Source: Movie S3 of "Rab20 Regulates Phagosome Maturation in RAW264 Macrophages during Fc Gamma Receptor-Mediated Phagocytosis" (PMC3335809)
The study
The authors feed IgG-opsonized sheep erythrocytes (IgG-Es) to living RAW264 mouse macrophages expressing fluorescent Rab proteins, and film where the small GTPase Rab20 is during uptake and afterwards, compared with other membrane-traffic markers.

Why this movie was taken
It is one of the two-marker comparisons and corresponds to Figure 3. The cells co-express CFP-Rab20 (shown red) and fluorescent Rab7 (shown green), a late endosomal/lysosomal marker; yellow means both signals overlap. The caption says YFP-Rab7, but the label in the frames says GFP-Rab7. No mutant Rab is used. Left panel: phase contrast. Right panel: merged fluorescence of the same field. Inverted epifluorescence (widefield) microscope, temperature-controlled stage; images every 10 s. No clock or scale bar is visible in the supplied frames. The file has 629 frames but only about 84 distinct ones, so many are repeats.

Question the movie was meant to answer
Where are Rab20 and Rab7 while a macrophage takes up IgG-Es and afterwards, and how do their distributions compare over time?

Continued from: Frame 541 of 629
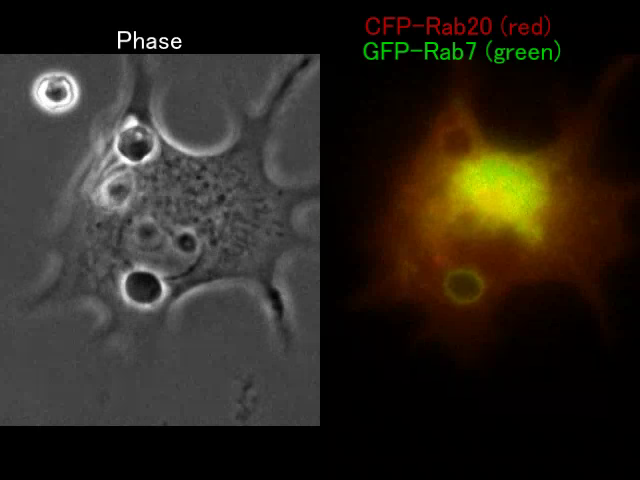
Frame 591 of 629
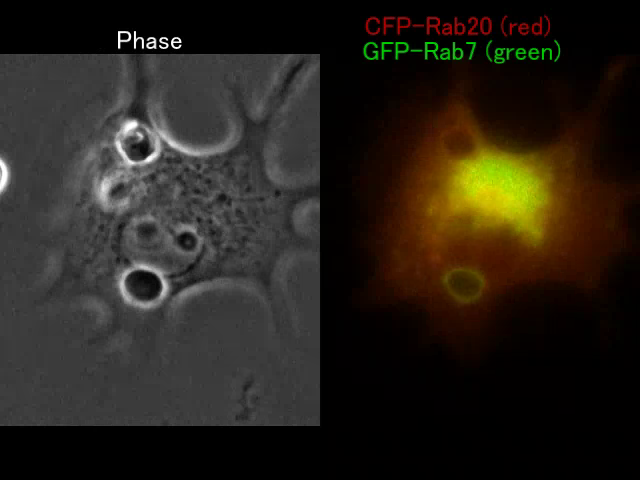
The macrophage has cleared most of the folded membrane between its second and third erythrocytes without visibly advancing either uptake. Over roughly 50 s by the capture interval, the folds became fewer and shorter, then merged into a low, smooth margin, which fits actin disassembly and membrane resorption. A faint curved fold beside the third erythrocyte at the end may begin another extension. The third regained bright glints, so my earlier readings of fuller wrapping there remain weak. The second stayed pale for most of the interval and then recovered a small dark centre, so tilt or depth probably explains its fading better than loss of haemoglobin.

A process on the far side lost its dark core and flattened or withdrew, and the faint Rab20 haze in it diminished, suggesting cytoplasm left it.

The third erythrocyte's hole still has no distinct rim in either Rab. The first phagosome, slightly more oval, keeps its ring with both Rabs at steady levels. Its coat is therefore long-lasting. The ring's share of Rab7 is about twice that of the surrounding cytoplasm, so leakage of Rab20 light into the Rab7 image cannot account for it.

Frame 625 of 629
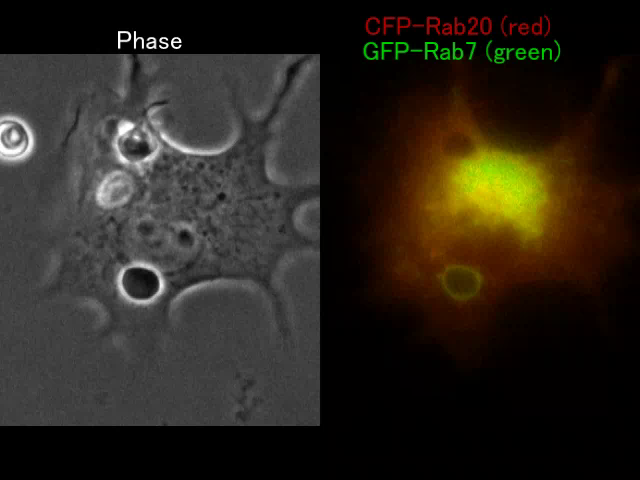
The macrophage ends the sequence still ruffling around its second and third erythrocytes, beside a first phagosome that keeps both Rabs. Over roughly 30 s by the capture interval, a slender fold rose on the spread lamella beyond the two targets and another grew beside the third, probably a new burst of actin assembly. Neither fold closes around an erythrocyte. The second again lost its dark centre and became a pale oval; the nucleoli look softer, so a focus shift could explain this. The third keeps a glinting, irregular border, so completed uptake remains unproven at both.

The third's hole still has no distinct rim in either Rab. The first phagosome's ring is little changed in composition, with a tiny spur that could be a tubule or adjacent endosome. Overall, in the one clear maturation sequence both Rabs became visible on the membrane together, soon after the erythrocyte darkened. Rab7 then climbed in steps about fivefold above its surroundings, while Rab20 rose less and levelled off without obviously leaving. Most Rab7 stays juxtanuclear. Rab20 may have arrived somewhat earlier, since its weak early rim lies within bright cytoplasmic haze.

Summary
IgG on the erythrocytes engages Fcγ receptors, actin (unlabelled here) probably pushes a cup around each target, and the resulting phagosome exchanges membrane with endosomes. The file holds 63 distinct images at 10 s, so it covers about 10.5 min and the frame number is close to the time in seconds. The macrophage starts with a bound, refractile erythrocyte. By about 2.2 min ruffles surround this target and it has become uniformly dark, suggesting enclosure, though sealing is never visible. It is then drawn toward the nucleus until about 4 min while the ruffles fold back. A faint ring of both Rabs emerges at about 2.4 min. Rab7 on it brightens steeply between about 2.8 and 3.5 min, as a punctum carrying both Rabs meets the ring, and more slowly to the end. The ring outlasts the ruffles, while most Rab7 stays juxtanuclear. From about 3.5 min the cell ruffles around a second and then a third erythrocyte in bursts of extension and collapse. The second darkens by about 6.1 min and the third, less evenly, by about 7.3 min, so both are probably largely wrapped, but neither gains a distinct ring by 10.5 min.

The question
The movie answers partly. Neither Rab clearly outlines the early cup. Both then appear around the first erythrocyte in the same image (frames 141–151), so no Rab20 lead can be resolved here. From then on Rab7 contrast on the ring rises about fivefold (frames 151–625), while Rab20 rises about threefold, levels off near frame 300 and remains to the end. Rab7 therefore accumulates alongside Rab20 rather than promptly replacing it. The ring's Rab7-to-Rab20 ratio roughly doubles while that of the cytoplasm and the juxtanuclear cluster stays nearly constant, so bleed-through of Rab20 into Rab7 or bleaching does not explain the gain. The Rab20 rim is the less certain one in this compressed merged movie, but GFP-Rab20 filmed without a second marker in the same study (Movie S1) also rings newly taken-up erythrocytes. Other work also places Rab20 on early phagosomes [PMC4004979]. The limits are one informative phagosome, no marker of closure, widefield haze that can hide an early Rab20 rim, and no view of whether Rab20 leaves later.

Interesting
1. A punctum carrying both Rabs approaches the neck of the first cup (about frames 57–97), waits there, and meets the ring at frames 177–207, during its steepest Rab7 gain, leaving a lasting bright nub. A peripheral late endosome may therefore supply the phagosome, although it lies across the nucleus from the main Rab7 cluster. I am fairly confident of the contact, but not of fusion or that it is the main source. Confocal imaging, a fluid-phase endosome dye and photobleaching of the ring would test this.

2. The second erythrocyte goes from its first ruffle to a dark body in about 2.5 min, similar to the first, yet has no distinct Rab ring more than 4 min later, whereas the first had one within tens of seconds. Its cup may not have sealed, its membrane may lie out of focus or in the glare of the nearby cluster, or the first phagosome may have drawn on a limited endosome supply. Confidence in the difference is moderate. Outside-accessibility labels, PI3P and Rab5 markers, and z-stacks would separate these.

3. Rab20 on the first ring levels off near frame 300 while Rab7 keeps rising in steps. This could mean that the two are supplied or retained separately on one membrane, or that Rab20 binding sites saturate early. Confidence is moderate for Rab7 and low for Rab20, whose rim is weak against bright haze. Unmerged channels, swapped fluorophores and longer filming would test this.

